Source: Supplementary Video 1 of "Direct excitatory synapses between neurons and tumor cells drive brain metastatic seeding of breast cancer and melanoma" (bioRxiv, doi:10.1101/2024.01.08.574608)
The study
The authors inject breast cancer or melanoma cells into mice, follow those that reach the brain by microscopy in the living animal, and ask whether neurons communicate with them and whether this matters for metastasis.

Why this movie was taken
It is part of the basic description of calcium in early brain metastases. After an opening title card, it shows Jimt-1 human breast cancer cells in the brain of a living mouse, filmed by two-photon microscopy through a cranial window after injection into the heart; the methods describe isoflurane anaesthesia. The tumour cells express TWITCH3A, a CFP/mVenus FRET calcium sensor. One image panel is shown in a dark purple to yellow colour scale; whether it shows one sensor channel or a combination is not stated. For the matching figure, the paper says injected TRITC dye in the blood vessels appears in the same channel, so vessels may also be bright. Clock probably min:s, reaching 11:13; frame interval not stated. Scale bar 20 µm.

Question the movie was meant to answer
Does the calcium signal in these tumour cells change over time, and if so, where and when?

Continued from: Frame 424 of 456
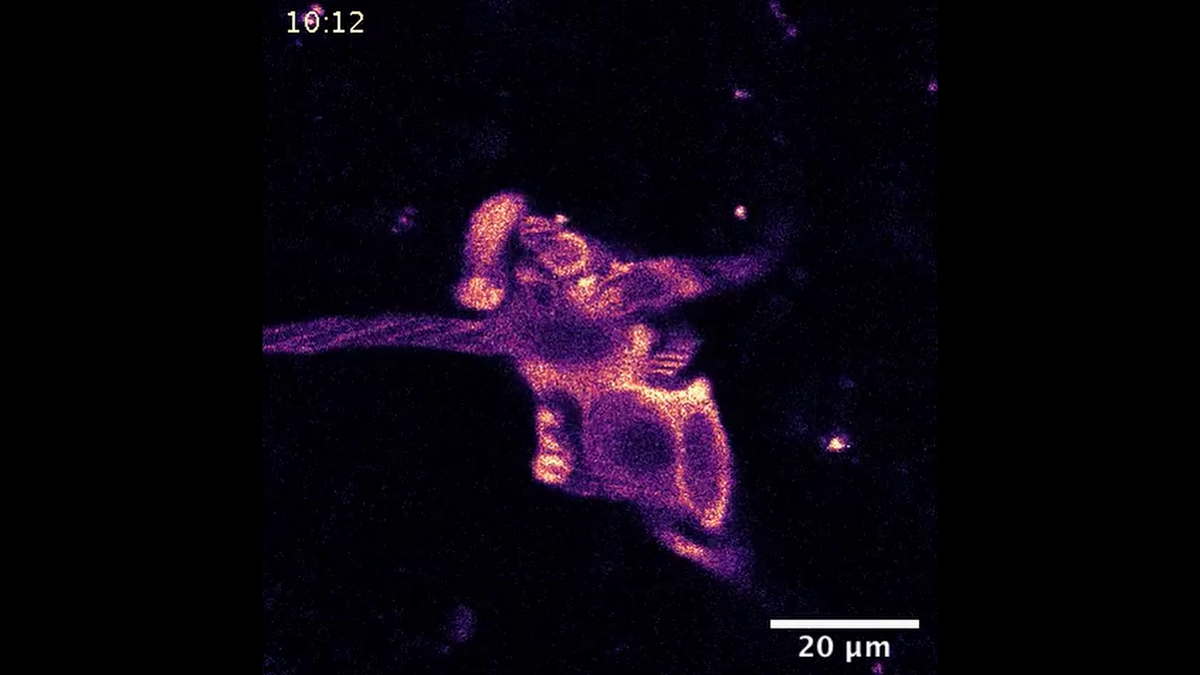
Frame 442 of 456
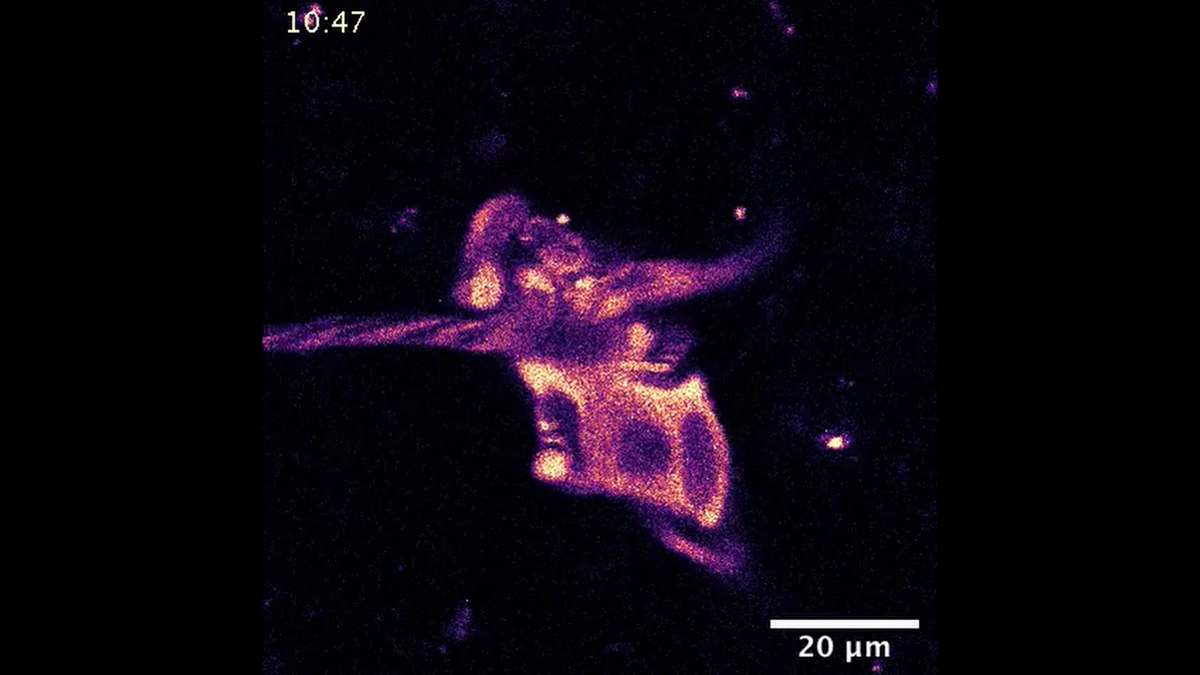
The round-nucleus tumour cell now joins this calcium rise, after a delay. Until 10:29 its cytoplasm stays at rest; it brightens at 10:32 and reaches its new level by about 10:40, its nucleus rising in proportion while remaining darker. In the first event it rose within seconds of the flank cell; here it lags by about 20 seconds and climbs for about 8. The inner arch, between the striped lobe and the upper cell's nucleus, again goes first, brightening from about 10:27 and strongly by 10:40. A signal passing from the outer arch or flank cell through this inner region to the round-nucleus cell, by gap junctions or released ATP, would give that order; a separate slow response to a shared input could too.

The flank cell dips slightly at 10:19–10:24 but stays raised, and the outer arch remains high. The upper cell's nuclear region rises only marginally, so the inner arch is either a local domain of that cell or part of another.

Blood does not follow: the upper loop or its lower lobe fills and empties several times, at 10:19, 10:33 and 10:43, while tumour calcium climbs once, and the long capillary stays streaked.

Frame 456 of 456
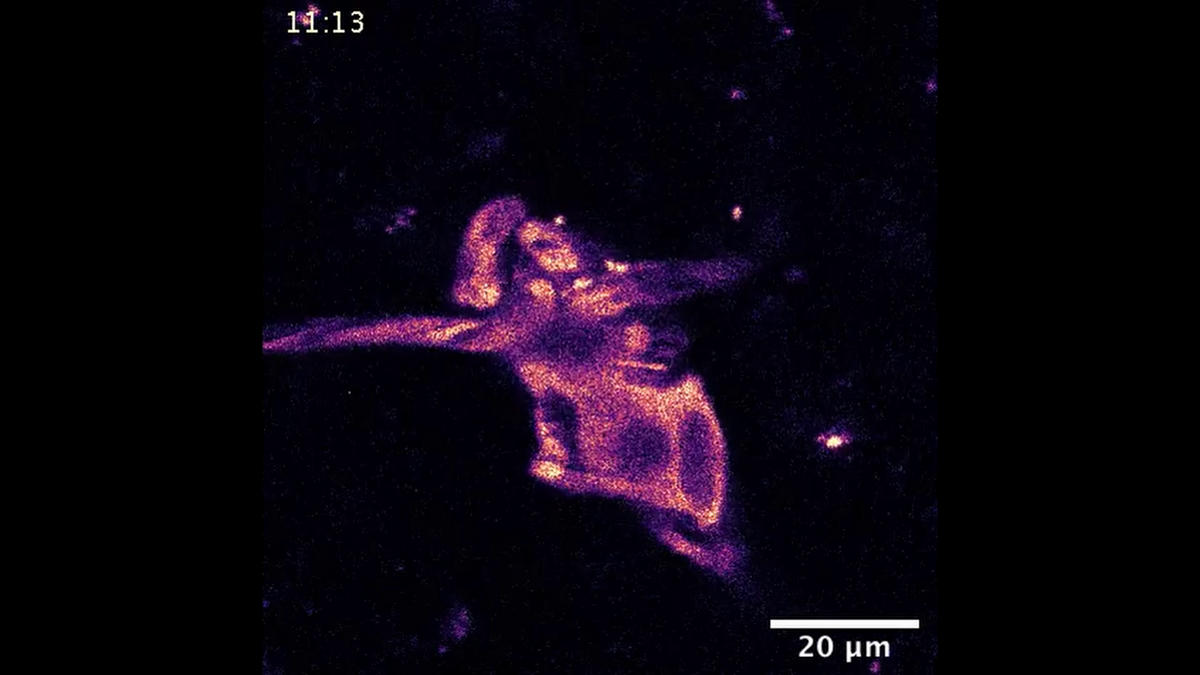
The tumour cells are only beginning to clear this calcium rise when the recording ends, and mainly in the arch. The inner arch dims from about 10:49 and has lost most of its rise by 11:13, and the outer arch is partly down. The round-nucleus cell falls only slightly and the flank cell keeps most of its rise a minute after 10:12, so release or entry probably continues in both while pumps gain elsewhere. The different rates again suggest separate calcium pools. With this last event still unfinished, the flank cell's earlier 40–60 second pacing remains suggestive only.

Blood again runs on its own faster schedule. The long capillary fills with plasma at 10:57, is streaked by 10:58, shows separate dark gaps at 11:02–11:03 that fit briefly slowed red cells, fills again at about 11:06, then streaks. It has kept flowing since it reopened at 07:40.

Overall, calcium in these cells does change: the flank cell is the most active, and its neighbours join in some events but not others. Neither the trigger nor any neuronal role is shown here.

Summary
Jimt-1 tumour cells form a small colony, with at least three probable nuclei, pressed against what look like perfused capillaries. Each cell presumably holds cytosolic calcium low by pumping it into stores and out of the cell; release or entry raises it briefly, and pumping restores it.

The flank cell and the arch beside it respond first at 00:33, followed within seconds by the round-nucleus cell and, more weakly, the upper cell. The round-nucleus cell recovers by about 01:27, the flank cell only by about 02:00, and no lasting rise is seen for four minutes. The flank cell then rises largely alone at 06:01 and 07:31. At 08:22–08:27 all three cells respond, the upper one leading and clearing last, and they are near rest by 09:00. The flank cell rises again at 09:09, and the round-nucleus cell follows at 09:38–10:00. From 10:09 the outer arch, then the flank cell and, from 10:32, the round-nucleus cell rise; clearance is incomplete at 11:13. Blood flickers separately, often within seconds, and one capillary, apparently stalled from the start, reopens at 07:40.

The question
The signal does change, so the movie answers the question, but only partly as a measure of calcium. Rises occur in the cytoplasm of individual cells, last about 15 to 80 seconds at half height, reach roughly 1.5 to 2 times the resting displayed signal, and number six in the flank cell, four in the round-nucleus cell and two clear ones in the upper cell. Compare the quiet colony in frame 256 with frame 130 (first response), 300 and 346 (flank cell), 370 (all three cells), 410 (round-nucleus and flank cells) and 424–456 (late activity). Nuclei keep their identity while only some cells brighten, which argues against bleaching or gain changes. Without both sensor channels, however, a FRET change is not proven, and TRITC contaminates nearby regions. One colony shows no cause and no neuronal role.

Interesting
The order of recruitment varies: the flank cell and outer arch start one event, the upper cell another, and the outer arch the last; twice the inner arch brightens seconds before the round-nucleus cell. This could reflect limited gap-junction or ATP coupling, or shared input (moderate confidence in the pattern, low in its cause). Blocking connexins or purinergic receptors, or uncaging IP3 in one cell, would separate these.

After about four quiet minutes, five flank-cell events follow, the last four starting roughly 40–60 seconds apart. Store-release cycling, changing anaesthetic depth or accumulated laser exposure could explain this (low confidence). Longer ratiometric recordings at varied laser power, in awake and anaesthetised mice, with store or entry blockers, would test it.

The long capillary holds an almost fixed pattern of blood for over seven minutes, then fills from the colony side and carries moving cells to the end (high confidence in the stall and reopening). Jimt-1 cells can occlude brain microvessels and slow red cells (PMC11534324), but spontaneous stalls also occur (PMC10495839), so the cause is open. The flank cell's third rise began before flow returned, so reopening did not start it; whether local oxygen or flow shapes later activity is a guess. Separate dye detection, line scans, oxygen probes and tumour-free capillaries as controls would test this.

